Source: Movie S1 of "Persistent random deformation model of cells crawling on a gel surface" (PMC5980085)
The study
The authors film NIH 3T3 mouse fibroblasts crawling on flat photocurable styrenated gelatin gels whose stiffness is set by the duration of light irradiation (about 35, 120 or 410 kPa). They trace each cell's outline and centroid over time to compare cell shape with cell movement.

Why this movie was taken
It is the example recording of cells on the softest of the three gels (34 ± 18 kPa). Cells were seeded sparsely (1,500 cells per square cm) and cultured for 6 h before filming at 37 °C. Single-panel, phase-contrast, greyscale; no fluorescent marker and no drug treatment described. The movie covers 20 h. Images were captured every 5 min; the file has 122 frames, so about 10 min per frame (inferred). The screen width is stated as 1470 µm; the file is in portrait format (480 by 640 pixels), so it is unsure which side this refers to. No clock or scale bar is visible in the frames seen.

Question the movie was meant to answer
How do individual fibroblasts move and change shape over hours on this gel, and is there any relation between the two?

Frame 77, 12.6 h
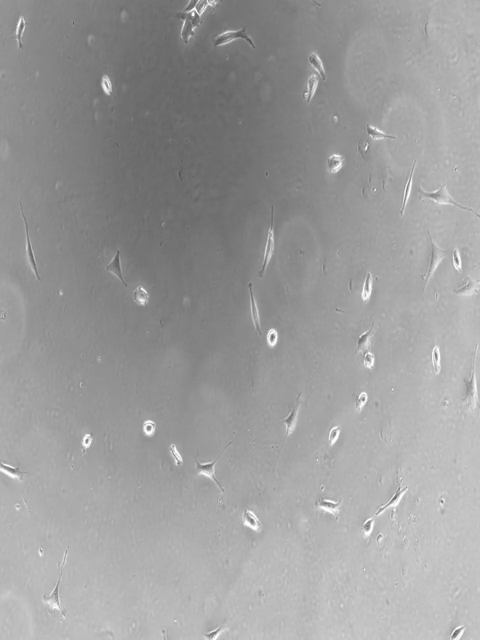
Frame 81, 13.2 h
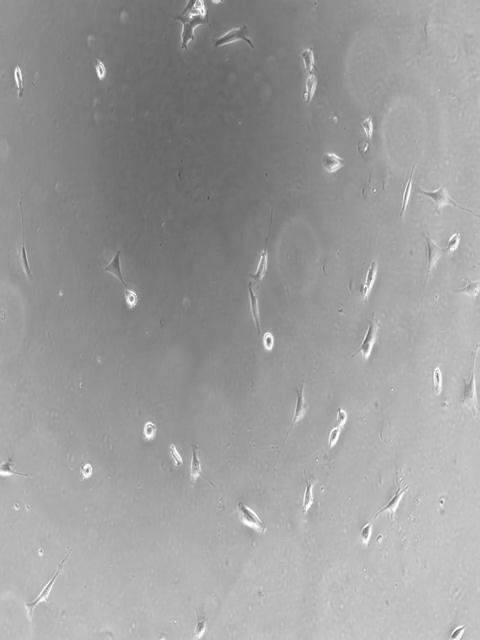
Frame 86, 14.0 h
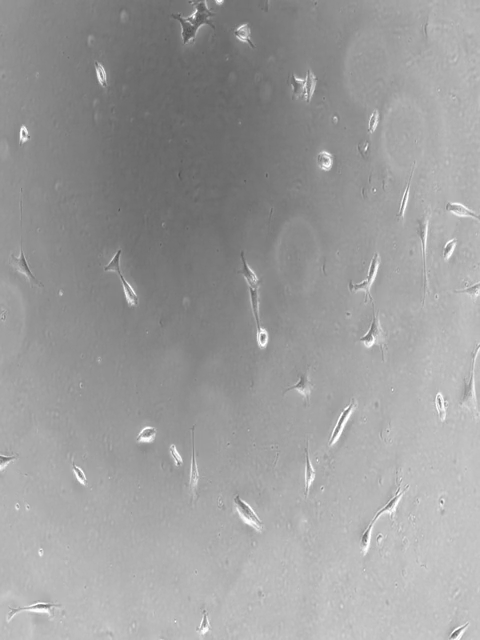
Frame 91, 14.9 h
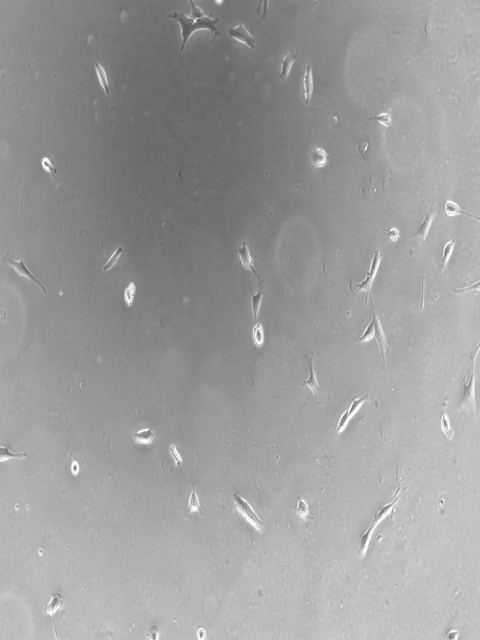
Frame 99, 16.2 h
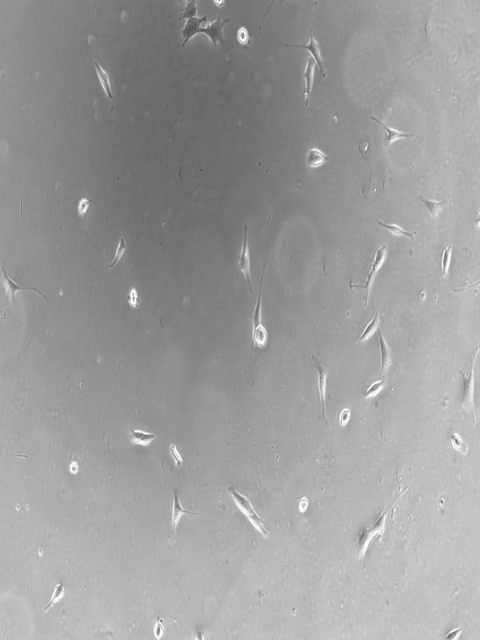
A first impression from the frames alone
One cell seems to switch from stretched spindle to compact, persistent traveller, then slows when it elongates. Seen: the likely same cell is a spindle at top left around 10 to 11.6 h, recoils out of view by 11.7 h, re-enters shorter, and then travels mostly compact, largely in one direction, about 460 µm between 13.1 and 20.0 h by the earlier tracing. Once it re-forms as an oblique elongated cell at about 18.8 to 19.0 h it advances very little. Established: some cells switch to low-adhesion, rounded migration, usually under confinement. Inference: losing adhesion on an open flat gel may release a fast weak-grip mode, and regaining length may end it. Identity across its exit is not certain.

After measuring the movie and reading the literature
One unusually fast fibroblast, but not because compact
One fibroblast (1 of 59 tracked) crawled unusually far and straight over a soft gel for about six hours, but its speed showed no overall relation to how compact it was, so the proposed switch into a weak-grip mode is not supported.

The long run down the left margin is real and unusual, but it does not show that compactness releases speed. The decisive tests, adhesion and actin markers and integrin blocking, cannot be made from this movie.

A correction comes first. The file is squeezed sideways: nearly all compact cells appear as upright ovals, whereas the paper's own landscape frame shows round cells and discs. In corrected geometry the cell travels 462 µm net between frames 81 and 122, matching the first reader, and 543 µm from frame 77. It is the fastest of 59 tracked cells. The field did not drift and five nearby debris marks stayed still, so it was not carried by flow.

The cell does not vanish. A clipped round body is visible at the top edge at frames 72-73 and re-emerges. It was already compact and quick when it entered the field, before its spindle phase. So it cycles between shapes; it does not switch once.

Speed within this track is unrelated to compactness overall: rho is weakly negative and not significant at four thresholds, and weakly positive without the final stall. Two equally compact stretches differ more than two-fold in speed. One measurement favours the first reader: the few most elongated steps are slow. Many of them belong to the final stall. Compact stretches of other cells are mostly slow.

What can be seen looks like ordinary crawling: dark branched processes, repeated stretching and rounding, steps along the long axis, and at the end a thin tail behind a front that hardly advances. However, processes did not point ahead more often than shuffled steps would give, so process-led pulling is a visual impression, not a tested result. That the tail causes the stall is also inferred.

The source paper describes this style of movement in general and ties speed to extension and contraction. It does not discuss this cell, which lies above the plotted ranges of Figs 1F and 4A. Spontaneous switching between crawling modes on flat substrates is known in another cell type (PMC4749554).

What remains is modest. This one cell moves at 98 µm/h where a line fitted to the other 58 tracks predicts 38 from its rate of shape change, and thinning the frames does not remove the excess. Thinning cannot exclude extension-retraction pairs faster than 10 min. Faster imaging of more such cells would be needed.

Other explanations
1. Weak-grip compact mode (first reader), about 12%. For: compact and fast for hours (target 20-step windows 88-121 µm/h at mean AR 1.4-1.8); slow when AR is 1.8 or more. Against: no significant within-track relation; fast while AR is about 1.6 (77-83, 129 µm/h) and slow at AR 1.25 (104-107); other cells' compact windows are slow (median 16 µm/h, 232 windows; elongated 24); within-track rho has median -0.01 over 59 tracks, 30 negative. Adhesion was not measured, so it is not excluded.
2. A distinct persistent, keratocyte-like state not set by compactness, about 15%. For: excess movement for its shape change. Against: visible stretch-contract cycles and branched processes; one cell.
3. Flow or stage drift, under 1%: still debris, no drift.
4. Two cells joined in error, under 3%: continuous at the edge.
5. Stall caused by a neighbour or fibre: not excluded; it passed near a neighbour's fibre at about 109-113 without stopping.

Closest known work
PMC5980085 (source, opened): same cells and gel; extension-contraction crawling along the long axis. Differs: this outlier is not described.
PMC4749554 (passages opened), the nearest other: H1299 cells switch spontaneously between Discontinuous (protrude, polarise, retract tail) and Continuous modes on flat fibronectin-coated glass. Same: spontaneous heterogeneity and switching without confinement. Differs: cell type, substrate; its Continuous mode is slower and low adhesion favours Discontinuous.
PMC8880509 (passages opened): transformed fibroblasts are less elongated, faster and less directional. Differs: a population comparison, and opposite in directionality.
PMC4328143 (abstract only): stochastic switch to fast stable-bleb motility in zebrafish progenitors; no such stable bleb was recognised here.
Left as new: one 3T3 cell moving about 2.6 times faster than its rate of shape change predicts.

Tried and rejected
My first analysis treated pixels as square and found speed rising with aspect ratio (rho +0.36, and about +0.5 before the stall) and leading processes beating chance (p 0.0045). Both vanished after aspect correction. Uncorrected phase-by-phase process tests were already weak. A trailing-versus-leading test of the stall had only 4 trailing cases and no usable steps in most of the stall. The runner-up in excess movement (residual 53 µm/h, a short track, frames 46-66) fell to 35 and 33 on thinning, while the target stayed at 66-68. Positive control: speed against rate of elongation change, rho 0.83 across 59 tracks; length change against speed positive in 54 of 59, partly segmentation coupling. Two runs returned nothing and were redone; a sizing attempt on reference cells hit the wrong places.

